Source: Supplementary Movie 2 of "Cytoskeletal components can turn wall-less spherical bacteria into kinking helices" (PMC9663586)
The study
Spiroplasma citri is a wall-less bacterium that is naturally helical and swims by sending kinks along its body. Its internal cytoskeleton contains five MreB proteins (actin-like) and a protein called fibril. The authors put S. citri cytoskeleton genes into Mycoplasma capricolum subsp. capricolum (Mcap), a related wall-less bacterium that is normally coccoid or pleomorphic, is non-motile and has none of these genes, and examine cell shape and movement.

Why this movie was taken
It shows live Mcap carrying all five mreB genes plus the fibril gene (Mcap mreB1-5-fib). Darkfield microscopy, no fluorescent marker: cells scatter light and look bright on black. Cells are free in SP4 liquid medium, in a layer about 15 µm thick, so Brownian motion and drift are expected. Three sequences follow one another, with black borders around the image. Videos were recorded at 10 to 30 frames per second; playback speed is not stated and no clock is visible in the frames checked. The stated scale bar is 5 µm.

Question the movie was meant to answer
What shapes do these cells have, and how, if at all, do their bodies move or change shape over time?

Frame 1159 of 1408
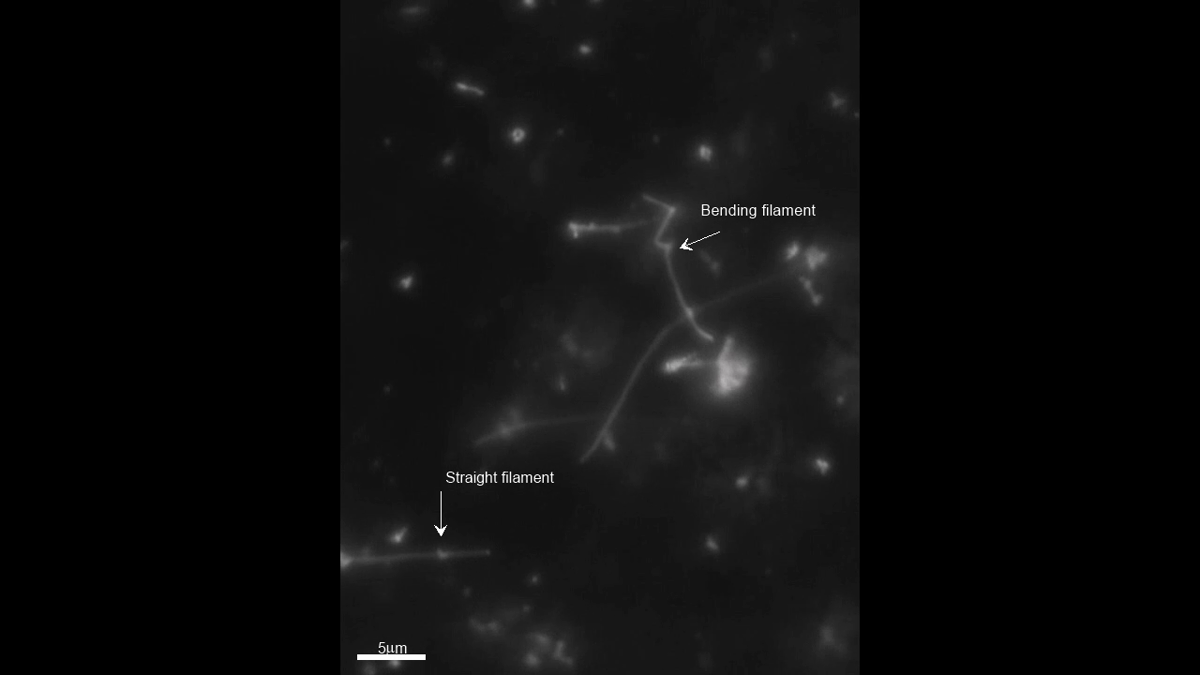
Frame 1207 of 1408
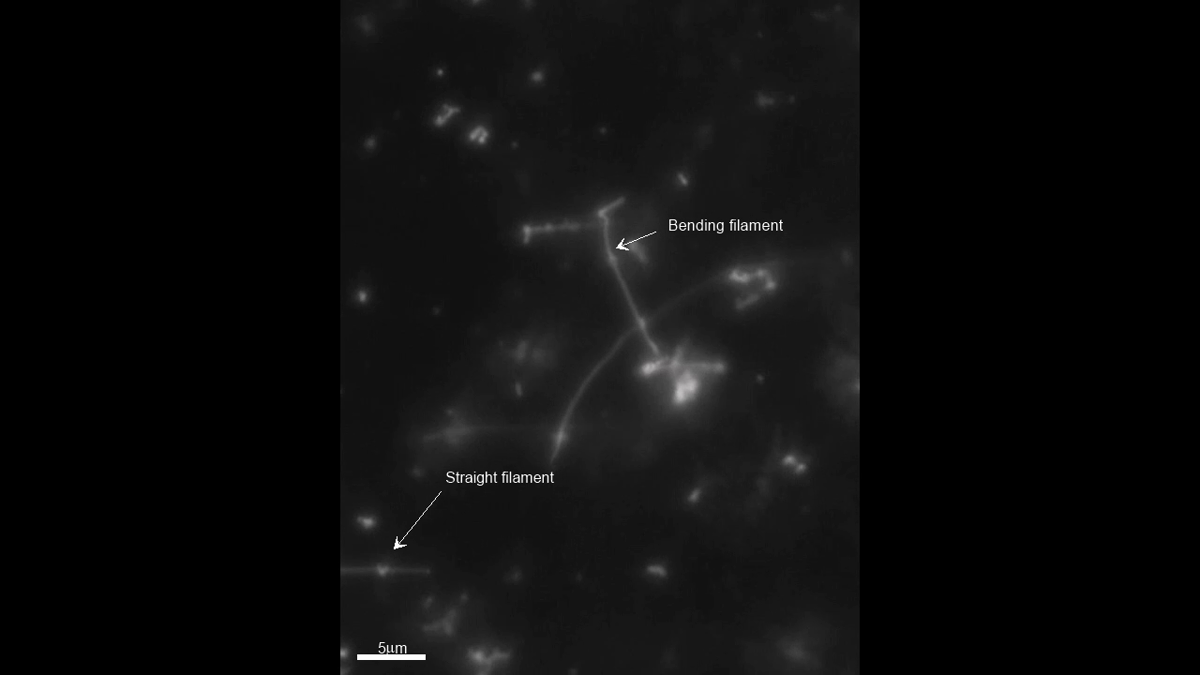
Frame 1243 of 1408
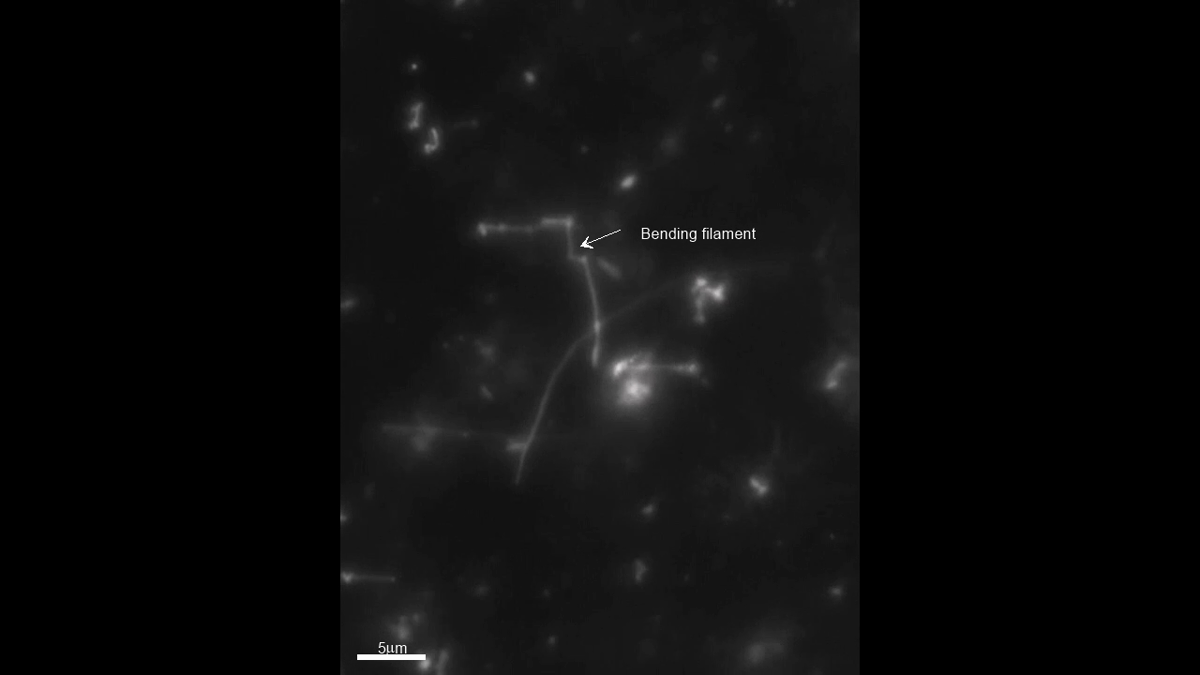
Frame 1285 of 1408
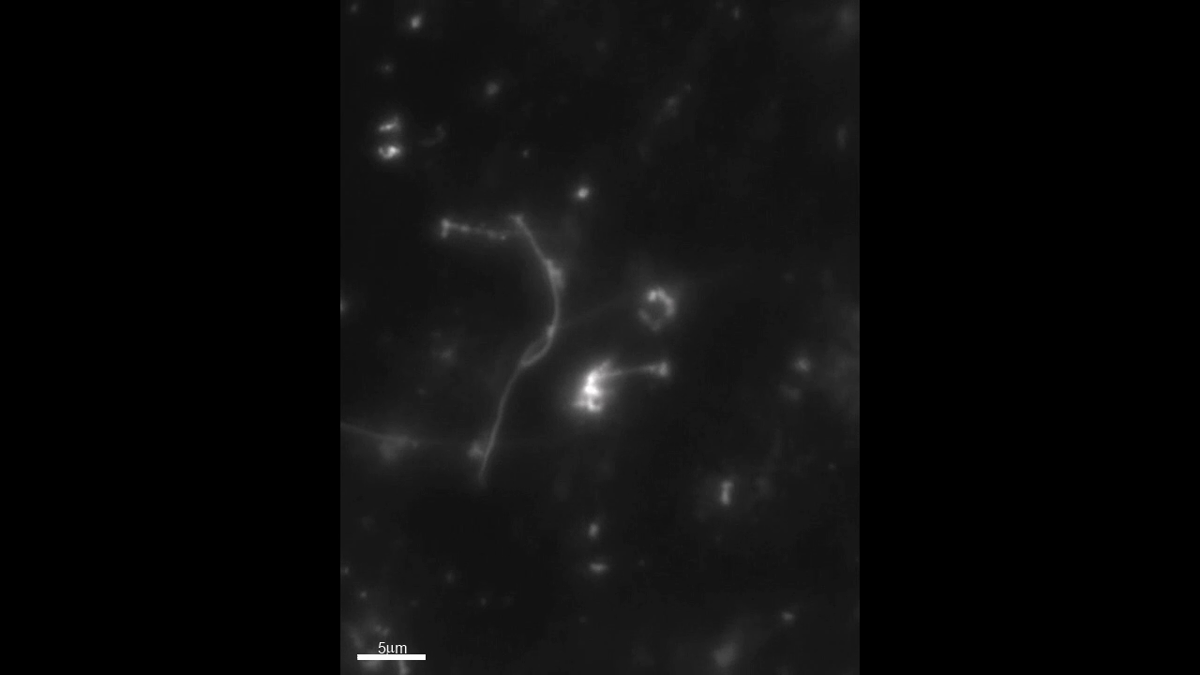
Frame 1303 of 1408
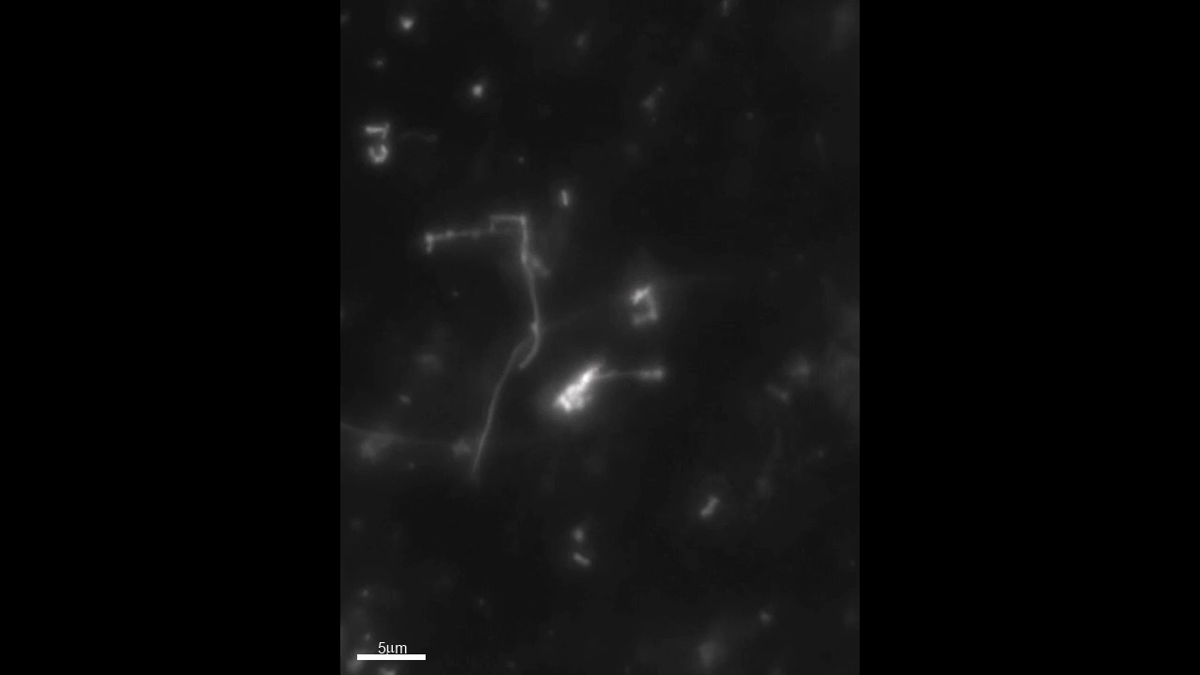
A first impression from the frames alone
A recurring 1 µm step of two opposite bends resembles a stalled kink pair. Seen: beside the knot, a short segment of about 1 µm sits between two sharp, opposite bends and shifts the axis sideways (1159, 1243, again near 1331). It opens and re-forms at about the same place, sometimes mirrored. Known: Spiroplasma kinks usually come in pairs bounding a stretch of opposite handedness. Inference: the step, about one coil spacing of the kinking helix, could be a small switched domain that appears and collapses without travelling because no continuous coil carries it. Soft sites plus rolling could mimic it.

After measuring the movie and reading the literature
Passing one-micron jog beside a filament's soft joint
In one engineered Mycoplasma filament a roughly one-micron jog appears briefly next to a bright knot in about 9 of 78 video samples, and because its two bends occur together no more often than chance, a few floppy joints explain it better than a stalled Spiroplasma-type kink.

What went against a firm answer comes first. Travel of the step could not be tested properly: in the kinking helix used as a control, large bends appeared in 6 of 114 samples but lasted one or two samples, so this sampling cannot follow a kink. Handedness cannot be seen in this filament. The other two movies show no comparable filament in the frames viewed, so this is one filament in one sequence.

The jog itself is real. In raw close-ups a 0.9-1.0 µm piece of filament sits between two sharp opposite bends beside the bright knot (frames 1159, 1162, 1189, 1243, 1330, 1363). Opposite bends of at least 25° occur in 9 of 78 traced samples, or 10 of 78 by a second tracing, with 6 shared. After removing samples near the arrow or after a rod touches the knot, only 2 of 34 remain.

The stalled-kink reading is not supported. It predicts that the two bends appear and vanish together. Large bends were found at the upper site in 15 samples and at the knot in 26, and both in 6, against 5.0 expected by chance (p 0.56; 5 against 4.3 with arrow-touched samples removed). Bending is concentrated at fixed places: 23° at the knot and 16° at 0.9 µm above it, against 4-5° along the long arm. The arms are not clearly kept parallel in step frames. A flat rigid zigzag rolling over is disfavoured by the wide range of bend ratios.

A few soft joints fit best. A hand-tuned chain with three hinges and no active switching gives 4-8 step frames in 78. It falls short of the 9-10 seen, and the bends oppose each other in sign (r -0.34 to -0.54 across tracings and subsets) more than in the simulations, whose lowest value is -0.28. Thermal cause, the nature of the joints and this extra coupling are untested. End restraint, a side branch or tracing error may contribute.

The source paper already describes bending nonhelical filaments, flexible and rigid bodies, and branching after defective septation; its peer-review file quotes 'bending of the rigid zone following a flexible point' and points to this movie. Figures 1-5 and Supplementary Figures 2 and 3 show no joint dynamics. What is left as new is a small detail of a known behaviour: paired soft sites in a single filament. Interest is low.

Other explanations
1. Stalled or aborted kink pair (a short piece of switched handedness). For: about 1 µm spacing, sign anticorrelation, kinks elsewhere in this strain. Against: both bends together only at chance rate, 6/78 vs 5.0; no coil visible; arms are not clearly kept parallel, mean absolute net bend 22° in step frames vs 30° otherwise, up to 41°; largest bend 1.8-3.6 µm along the long arm about 14°. Not decisive: short life, because in the kinking helix used as a control large bends also rarely last more than one sample. Handedness cannot be seen. About 7%. 
2. One rigid 3D zigzag rolling about its axis. For: mirrored views. Against: a flat rigid shape keeps a fixed bend ratio; upper/knot ratio ran from -1.4 to +1.6 among 27 samples. Nonplanar shape with tilt was not fitted. About 7%. 
3. Overlay, tracing or overlapping rod makes the steps. For: arrow near several frames; 4 of the 10 free-path events differ from the forced-path list; only 2 events in the strictest clean subset. Against: 1159, 1162 and 1243 are plain in raw close-ups before rod contact. About 6% for the set as a whole.

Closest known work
Nearest: PMC9663586 (source, opened): bending nonhelical filaments of the same strain and, in review, a 'flexible point'. Left as new: only that one filament has two soft sites 0.9 µm apart whose bends tend to oppose in sign. PMC8432965 (opened, passages): a kink is a boundary between two handednesses and travels along a helix; here no helix is seen. PMC9710875 (opened, passages): syn3B with Spiroplasma MreBs, filamentous cells moving without swimming; no fixed-joint step in the passages read. PMC13310577 (opened, passages): kinks not fully reaching an attached pole and A22-stalled movement, in helical cells. PMC6244147 (abstract only): Brownian reorientation of spiroplasmas.

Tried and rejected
Frozen frames (1303-1315, 1387-1399) were dropped as non-independent. First scale-bar readings were cut by the crop and redone. Forcing the path through the knot could create double bends, so a free path was traced: step list 9 to 10 with 6 shared, large same-sign pairs 0 to 3, so a '6 to 0' sign bias is not robust. Positive control run on the kinking helix: the bend measure finds bends >=30° in 6 of 114 usable samples, at 0.39-0.71 of the length, but they last one or at most two samples and the foreshortened cell was often lost, so it shows that kinks are detectable, not that travel can be followed. Hence I do not claim that the step is proved not to travel, only that no large bend was sampled in the long arm. My earlier count of 73 shifts was wrong: 72. The three-hinge simulation was hand-tuned; a branch contact was not simulated.

